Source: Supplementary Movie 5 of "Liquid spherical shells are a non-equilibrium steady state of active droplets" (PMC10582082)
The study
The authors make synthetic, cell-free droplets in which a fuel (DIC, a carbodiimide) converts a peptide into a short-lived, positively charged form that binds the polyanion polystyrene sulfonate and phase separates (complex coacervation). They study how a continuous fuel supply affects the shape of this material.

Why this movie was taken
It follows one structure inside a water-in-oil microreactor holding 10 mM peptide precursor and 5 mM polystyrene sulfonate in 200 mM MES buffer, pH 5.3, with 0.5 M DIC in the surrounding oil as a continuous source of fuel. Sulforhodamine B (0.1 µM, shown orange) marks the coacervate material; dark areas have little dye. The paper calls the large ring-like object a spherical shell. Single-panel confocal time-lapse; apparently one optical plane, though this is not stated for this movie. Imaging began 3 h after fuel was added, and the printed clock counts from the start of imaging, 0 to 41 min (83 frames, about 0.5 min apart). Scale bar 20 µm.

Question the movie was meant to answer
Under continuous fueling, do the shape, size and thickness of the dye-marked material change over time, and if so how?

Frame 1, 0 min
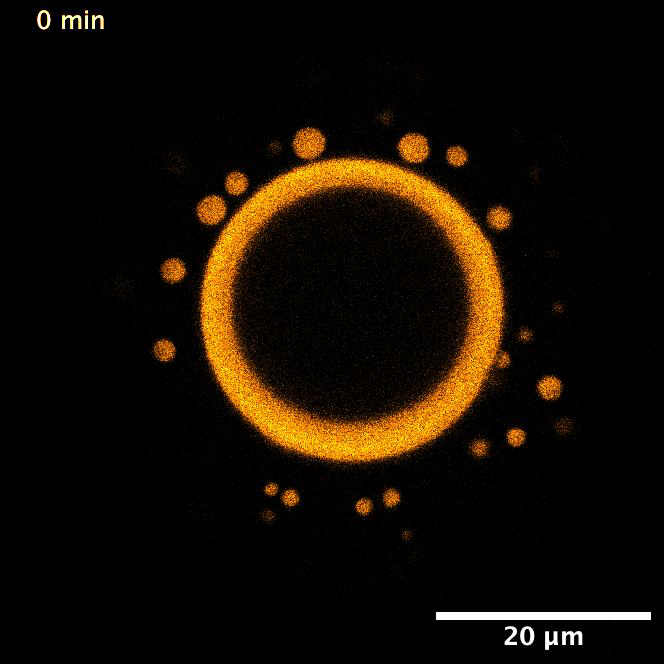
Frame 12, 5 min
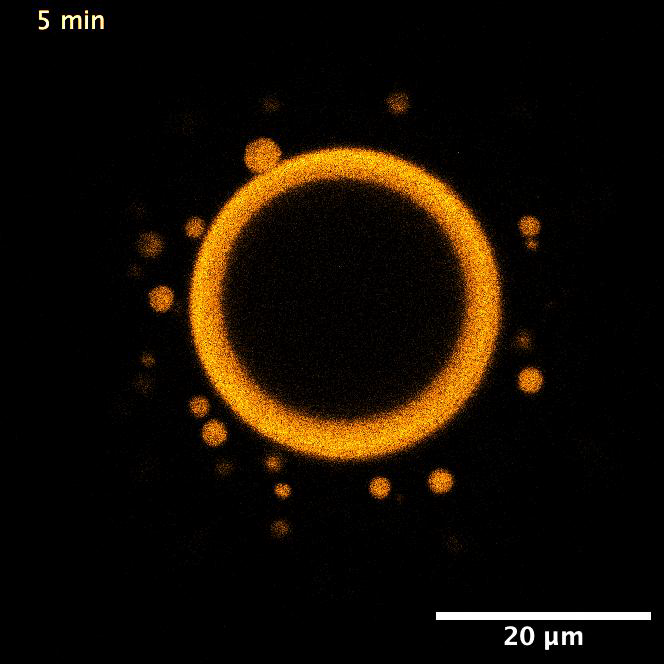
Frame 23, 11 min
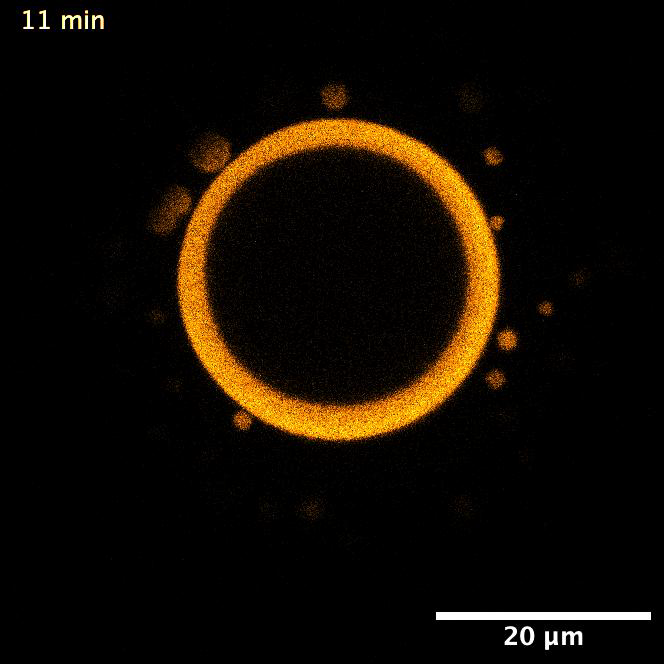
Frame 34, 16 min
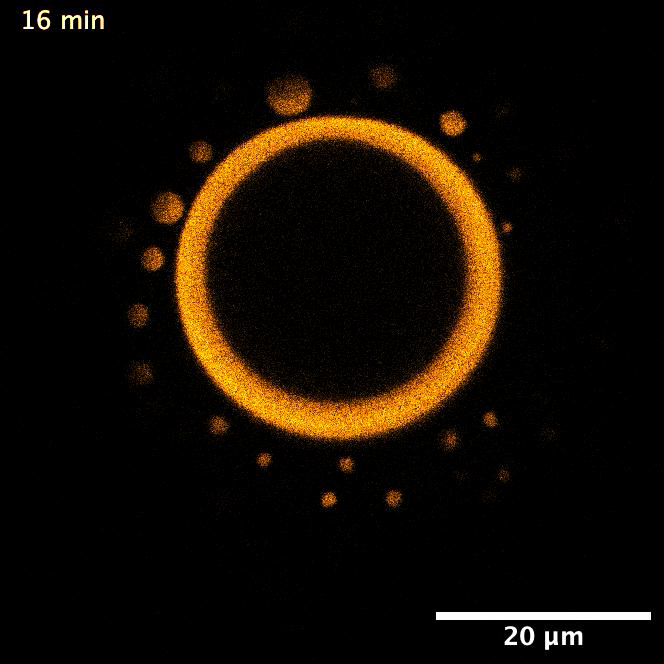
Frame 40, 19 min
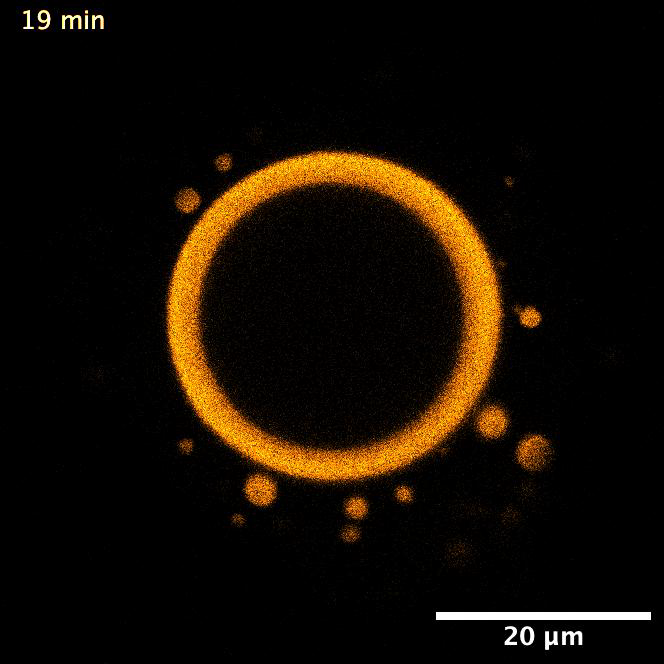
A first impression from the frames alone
The shell inflates and gains coacervate together, so its material grows roughly with its surface area. In sharp views the outer diameter goes from about 28.3 to 32.4 µm and the core from about 22 to 26.6 µm, while the wall stays near 3 µm. Sphere geometry on these values gives about 26% more coacervate, 31% more outer area and 75-80% more core volume. Swelling at fixed coacervate volume would have thinned the wall to about 2.2 µm. Adding the width around a fixed core would have thickened it to about 5 µm. Neither is seen. Inference: a length set by reaction and diffusion fixes wall depth, and water enters the core. One untested possibility is that polyanion and precursor released at the inner face draw that water in osmotically.

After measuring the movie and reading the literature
Liquid shell's outline widens, wall barely changes
In one movie of one fuel-driven liquid shell, the outline widens by about 15% while the wall stays close to 2.7 µm, but because such shells are domes wetted onto the container floor, a single image plane cannot tell growth from sideways spreading.

The question is whether one fuelled shell grows by adding material in step with its surface. The decisive test, its height over time, cannot be run: the movie has one plane.

What is seen is clear. In this one shell the outer diameter rises from about 28.4 to 32.4 µm and the core from about 23.2 to 26.8 µm in sharp views, with the wall between 2.6 and 2.8 µm. Focus wanders and alters the apparent wall by up to half a micrometre, yet four of four edge-sharpness classes give the same widening, 0.12–0.13 µm per minute. Wall trends range from slightly thinner to slightly thicker depending on the correction, so it is constant to about a tenth. Fixed material at fixed shape would have thinned it to about 1.9 µm. That is excluded.

Two corrections follow. Frames 52–61 copy 41–50 exactly, so clock-based rates are probably too low. More importantly, these shells are not spheres: the authors state that they are half domes wetted to the floor, and side views of another droplet show it sinking and broadening as its top view enlarges. In Movie 6, sphere arithmetic makes a droplet appear to gain 83% in volume largely before any core appears.

Footprint and wall therefore do not give volume. With the sharpest early and late footprints, a hemisphere sinking from 14.2 to 12.0 µm keeps its coacervate and nearly its core volume. With focus-corrected footprints, constant coacervate would still need a core 25–32% larger and a thinner radial wall, and depth fits leave roughly 25% gain. These go against pure spreading. On the other side, a 28–39% gain conflicts with the constant mean reactor volume reported from 2 to 4 h. I put spreading as a major part at about 50% and true growth at about 35%.

The constant wall is the authors' own result across reactors, with a reaction–diffusion model behind it. It did not repeat in the one other shell: Movie 6, still forming, thins while widening. Osmotic core swelling has a precedent in DNA droplets, but is untested here, and the source reports two polyanions equally bright in the core and outside.

What remains new is modest: one shell presented as stable widens by about 15%, and I found no place where the paper plots this. Side views of several shells over time would settle the cause.

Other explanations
1. True growth at fixed wall thickness: coacervate and core both increase (first reader). About 35%. For: constant wall; depth fits and focus-corrected footprints leave room for it; satellites touch and bulge into the ring (f5, f36, f75); brightness falls only about 5%. Against: mean total volume per reactor constant from 2 h (P=0.07 for 3 to 4 h, so a small rise is possible); height unmeasured.

2. Osmotic pumping of the core by released polyanion and precursor. About 5–10% as main driver; untested. For: an osmotic mechanism is established for DNA-droplet vacuoles (PMC10275875). Against: the source reports U15 RNA and dextran sulfate equally bright in core and outside, calls the shell permeable to molecules that partition well, and says droplet-forming materials are depleted from the core. It also reports one DNA oligomer excluded from the core.

3. Swelling at fixed coacervate volume and fixed shape: about 3%. The wall should fall to about 1.9 µm; it does not. Positive control: in-plane measurement does see thinning in Movie 6.

4. Focus drift alone: below 3%. It makes saw-teeth of about 0.5–1 µm, but the rise is the same in 4 of 4 sharpness classes. A changing plane may still contribute.

5. Duplicated frames or scale change: below 2% for the rise; duplicates distort only the time axis.

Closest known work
Nearest: PMC10582082 (source, opened): same constant wall over a wide range of coacervate volume, in experiment and theory; compares different reactors, not one shell in time, and calls the shell stable. PMC10275875 (opened by passages): DNA-droplet vacuoles grow linearly in radius and swell the droplet osmotically; same linear widening and dilute core, different chemistry, trapped solute, popping cycles. PMC10870063 (opened by passages): vesicle-like protein coacervate whose core widens while the shell steadily thins; opposite wall behaviour. PMC8217494 (abstract seen in search only): fuel-driven growth of droplets, no shell. Left as new: only that one shell called stable widens by about 15% in the plane at nearly constant wall.

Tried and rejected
Frame-repeat search: 52–61 = 41–50, not the cause of the trend but it distorts the clock. Raw wall against time: focus changes the wall by 0.4–0.6 µm, so replaced by matched sharpness. Forward model of a blurred shell: depth, axial blur and true radius trade off, and h often hits its upper limit at small blur, so it cannot decide spreading versus growth, though it leans toward some gain. Constant-volume cap model: answer on core volume depends on which footprints are used (x0.92–0.99 from sharp pairs, x1.25–1.32 from focus-corrected values). Total dye as a mass measure: rejected for saturation and focus. Movie 6 volumes use sphere geometry and are only a relative control.

